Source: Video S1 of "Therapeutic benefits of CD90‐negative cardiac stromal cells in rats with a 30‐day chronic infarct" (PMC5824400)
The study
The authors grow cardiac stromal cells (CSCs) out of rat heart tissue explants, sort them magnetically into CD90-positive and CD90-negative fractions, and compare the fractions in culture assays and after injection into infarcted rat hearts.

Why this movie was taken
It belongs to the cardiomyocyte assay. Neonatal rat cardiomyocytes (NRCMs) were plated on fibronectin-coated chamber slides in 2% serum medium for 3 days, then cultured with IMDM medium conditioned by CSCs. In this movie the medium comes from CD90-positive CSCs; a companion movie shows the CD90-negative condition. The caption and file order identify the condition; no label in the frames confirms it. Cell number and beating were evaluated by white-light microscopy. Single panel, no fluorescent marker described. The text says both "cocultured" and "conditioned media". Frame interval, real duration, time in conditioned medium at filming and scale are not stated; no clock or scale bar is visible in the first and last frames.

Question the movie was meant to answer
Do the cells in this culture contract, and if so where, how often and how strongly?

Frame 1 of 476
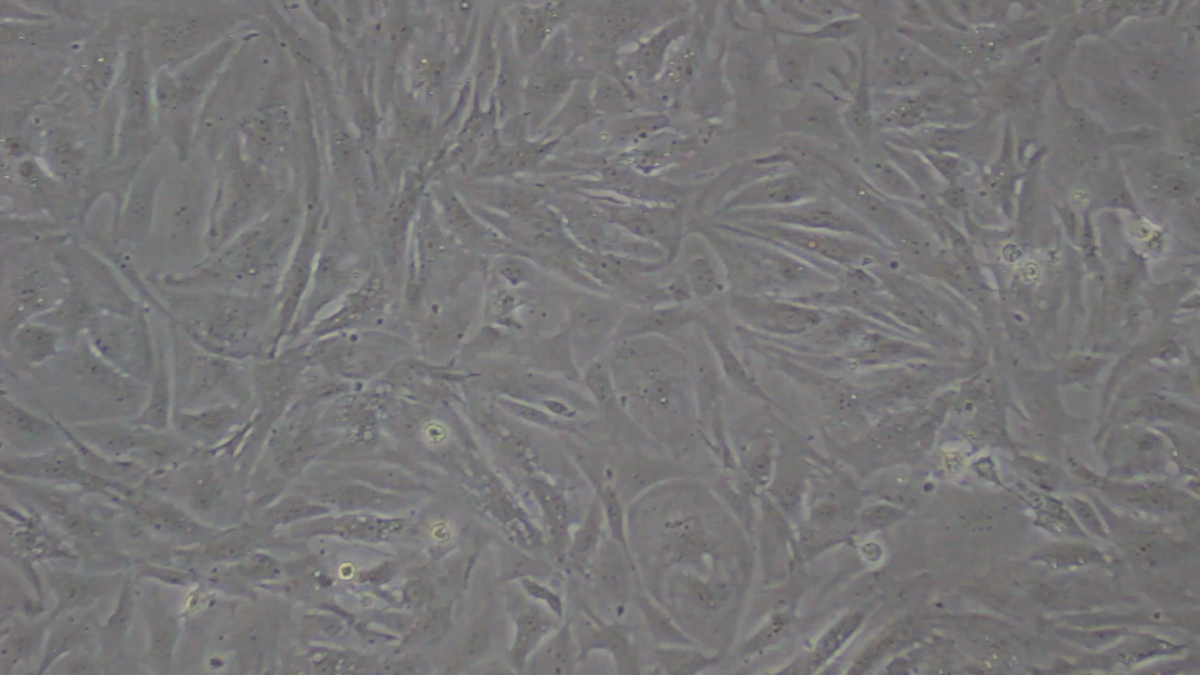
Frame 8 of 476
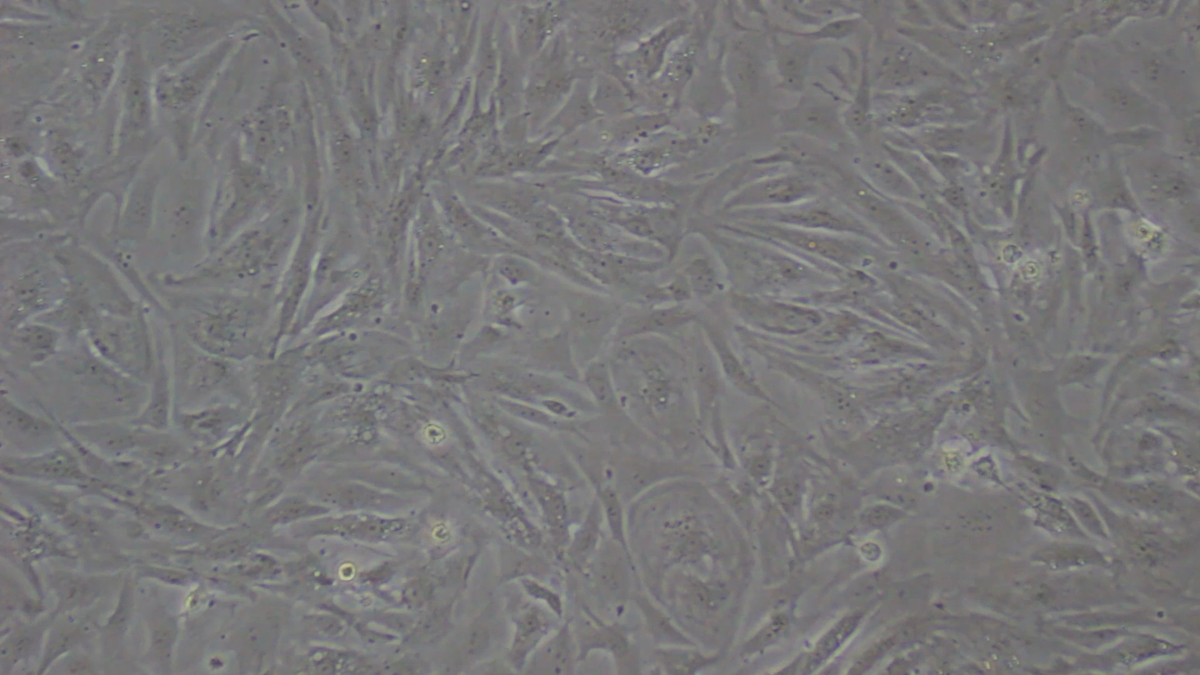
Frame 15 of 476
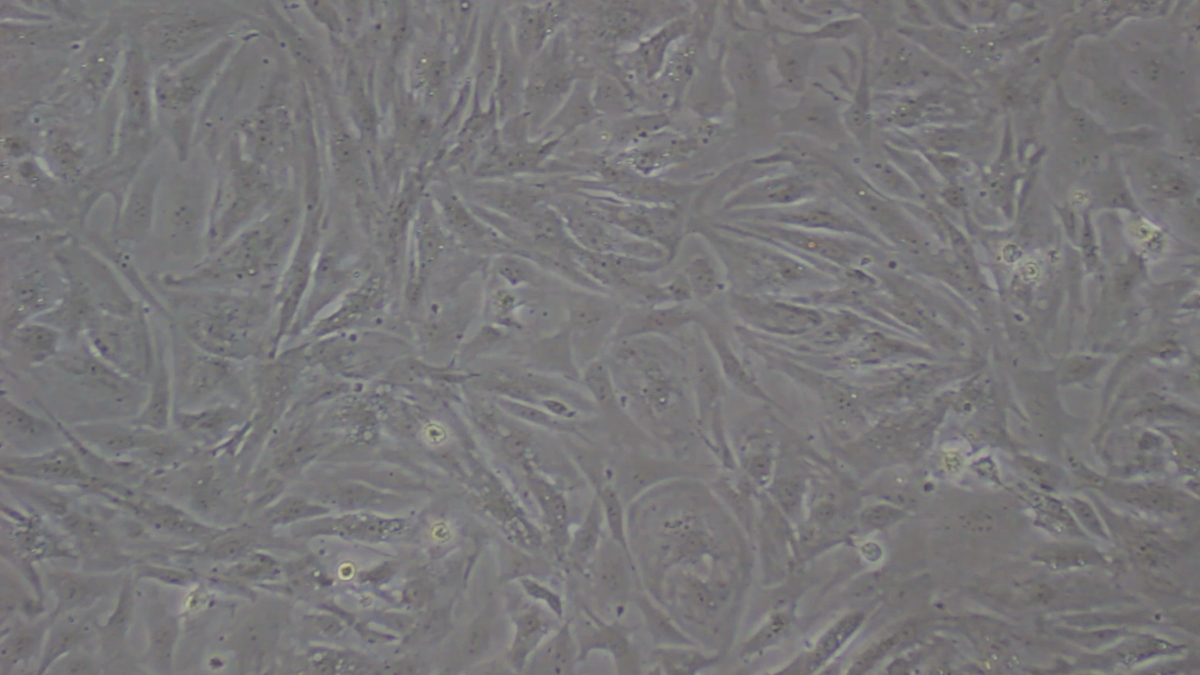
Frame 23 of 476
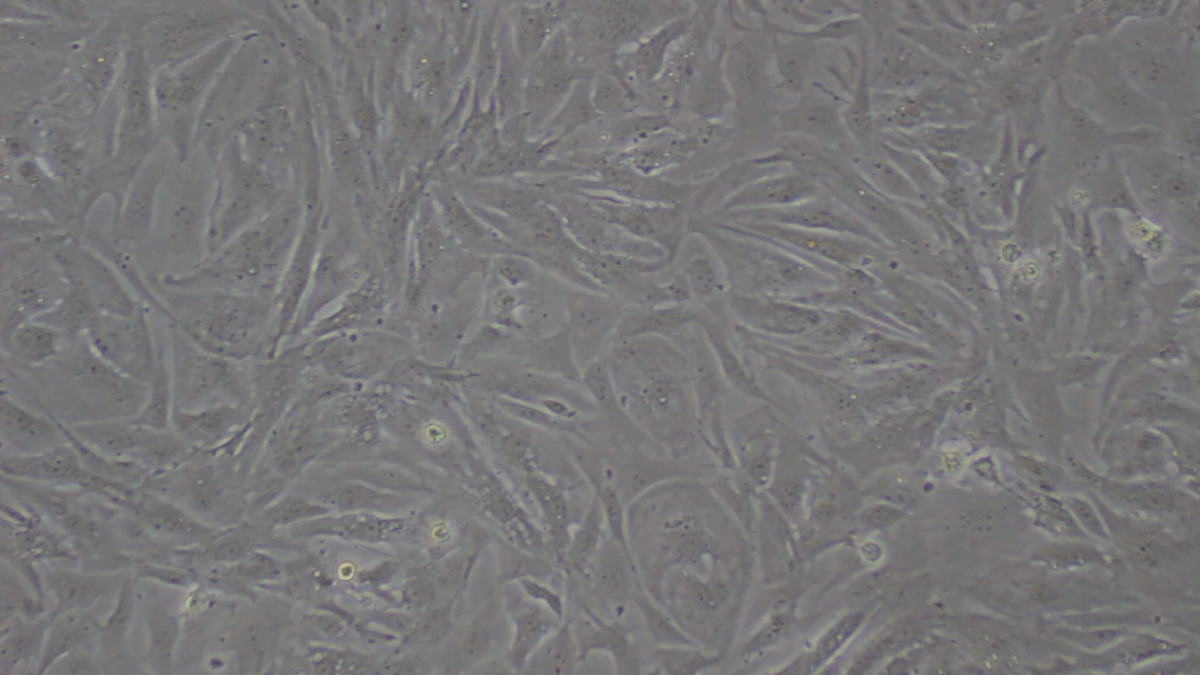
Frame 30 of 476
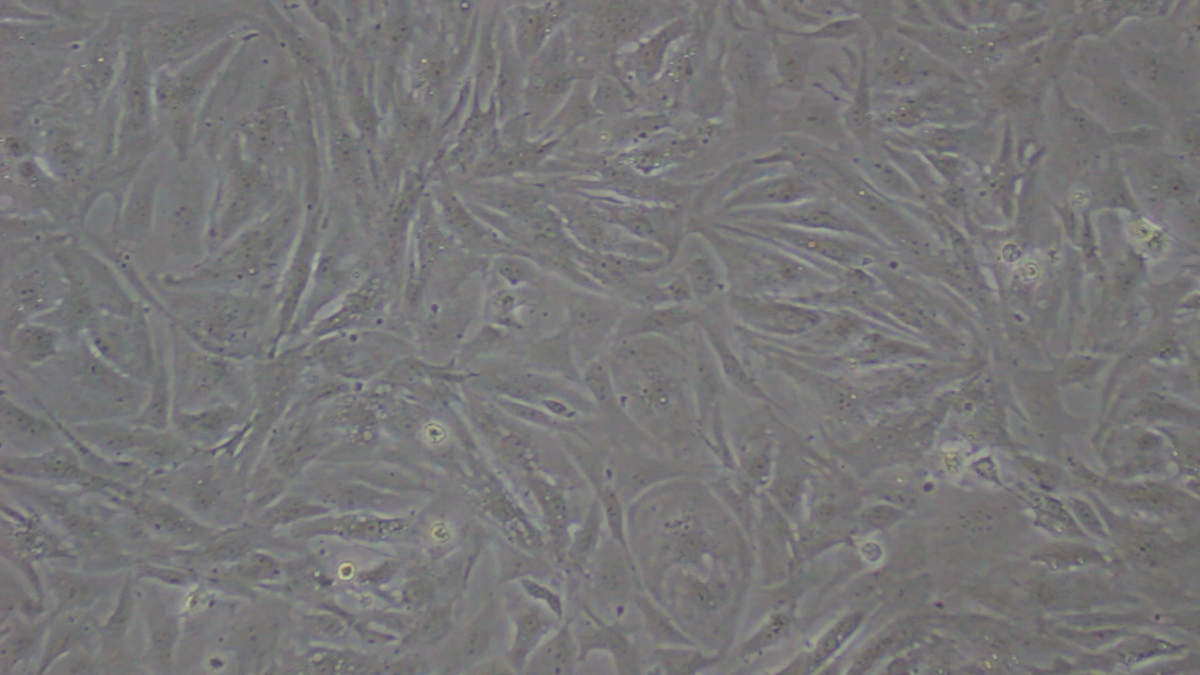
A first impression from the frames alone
The only beat falls at the very start of the recording. The earlier frame-by-frame notes place beat onset at frame 6 and find no layer-wide repeat through frame 476. If beats were rare and independent of filming, one starting within the first six frames of 476 would be an unlikely coincidence. The clip may have been started or trimmed on a beat. Light, stage or medium disturbance at the start may have triggered a quiescent but excitable sheet. The beat may also be the last of an unseen run. These alternatives differ greatly in what they say about the effect of CD90-positive medium. The timing is observed; the cause is inferred.

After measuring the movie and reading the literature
One early heartbeat, then a long silence
A sheet of newborn-rat heart cells contracts once, all together, six frames after the clip begins and then not again before it ends, and nothing in the clip shows whether the start of filming caused that beat or the clip simply began near one.

What caused the beat is untested: that would need footage from before frame 1, or repeated starts of filming, and there is one clip per condition. What can be checked is the timing, and it is right.

Neonatal heart cells that are coupled contract as a sheet. Tracking local displacement after removing camera motion finds one contraction in 476 frames, half-risen at frame 6.8 across almost the whole field within about one frame and largely relaxed by frame 21. No later sheet-wide beat occurs; a copy one tenth as large would have been caught, one twentieth might not. No local block passes threshold (0 of 267), and the strongest shows no visible twitch. The last frames hold a tempting burst of motion, but it is a rigid rotation without the beat pattern, and the companion ends the same way.

Could the start of filming have done it? The first frames are not perfectly quiet: image position, rotation and brightness take steps slightly larger than any later in the clip, and the companion's image also settles at its start. These steps are about a tenth of a pixel and under 1% of brightness. They could be camera settling, exposure or compression, and do not show that the dish moved or a lamp came on. They do suggest the clips were not trimmed, which counts against a cut start. Choosing a take that contained a beat, or chance, remains. The 'unlikely coincidence' is about 1.3% for a randomly placed beat, but the window was set after seeing it.

Was it the last of a run? The sheet before the beat is more relaxed than at frames 21-25, so a beat just before is unlikely. It is slightly less relaxed than at frames 91-100, which fits an earlier unseen beat. Drift limits both comparisons.

The companion, in CD90-negative medium, has 13 full beats 31-33 frames apart and was already in a beat at frame 1, in step with its rhythm. The lone beat is at least as large as 8 of 8 companion beats measured the same way. In these two clips the difference is frequency, not strength, if frame rate and magnification are equal.

The paper says contraction is poorer in CD90-positive medium and counts beating cells, without rate, timing or filming protocol. Pauses over 3 s in such monolayers are published, as is a 6 s interval.

My judgement: a real, single, full-strength beat in a rarely beating sheet, most likely early by selection of the take or chance. Triggering is possible and unproven. No effect of the medium follows from one clip. Longer recordings with randomised light onset would settle it.

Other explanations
1. Beat triggered by a disturbance at or just before the start (about 18%). For: early timing, an excitable sheet, and small abnormal steps in image position, rotation and brightness in frames 1-6. Against: the steps are about 0.1 original pixel and under 1% of brightness, may be camera or compression effects, and the companion's similar or larger image step does not visibly break its rhythm. No movement of the dish or change of lamp is shown. The stop rotation cannot test it, because only about 3 frames follow.
2. Last beat of an unseen run (about 15%). For: before the beat the sheet sits at 0.08-0.09 of beat amplitude, above its level at frames 91-100 (0.03-0.04; the difference's 95% interval excludes 0). Against: it sits below the level at frames 21-25 (difference -0.12 to -0.14, interval excludes 0), so a beat within about 20 frames before is unlikely. A 32-frame interval is borderline; longer ones are allowed. Camera drift confounds both comparisons.
3. Camera motion, refocus or codec artefact as the beat (<2%). Against: local convergent vectors, contraction-shaped rise and decay, companion-like amplitude.
4. Missed later full-size beats (<1%; beats under about 5% amplitude are not excluded). Against: injection test and detection of companion beats.

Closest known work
Nearest: PMC4452796 (opened), neonatal rat cardiomyocyte monolayers in 30 s videos; pauses defined as >3 s without contraction, in 0.05 of samples on glass to 0.24 on PDMS 1:40, and occasional pauses between bursts. Same: cell type, video motion analysis, pauses. Differs: substrate and drug study; I found no single beat followed by silence to the end of a clip and no link to the start of filming in the passages read. What is left as new is only this one instance, in one clip.
PMC9541716 (opened): murine cardiomyocyte cultures, irregular intervals, one isolated 6.07 s interval. Differs: electrode recording, shorter pause.
PMC3440323 (opened): prostanoid IP agonists slow and then abolish beating. Same: soluble factors can silence beating. Differs: defined agonists.
PMC5824400 (source, opened): same movies, condition-level claim only.
Searches for light-triggered beating without optogenetics returned nothing that tests it (titles and openings only).

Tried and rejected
1. A second beat at frames 473-476: rejected as in-plane rotation, also present at the companion's end.
2. Frame-to-frame difference as a beat signal: dominated by a 29-frame compression rhythm.
3. Fine 12-px blocks for local events: too noisy, replaced by pooled local projection.
4. My own first conclusion that the start shows no light step or jolt: withdrawn after comparing first-frame steps with later ones; small abnormal steps exist.
5. A local twitch at frame 453: below threshold, nothing visible.
6. Onset direction as evidence of a local trigger: spread only about 1 frame, too fast to resolve.
7. Frame rate: not stated. At about 30 per second (assumed) the clip lasts about 16 s and the companion beats about once a second.

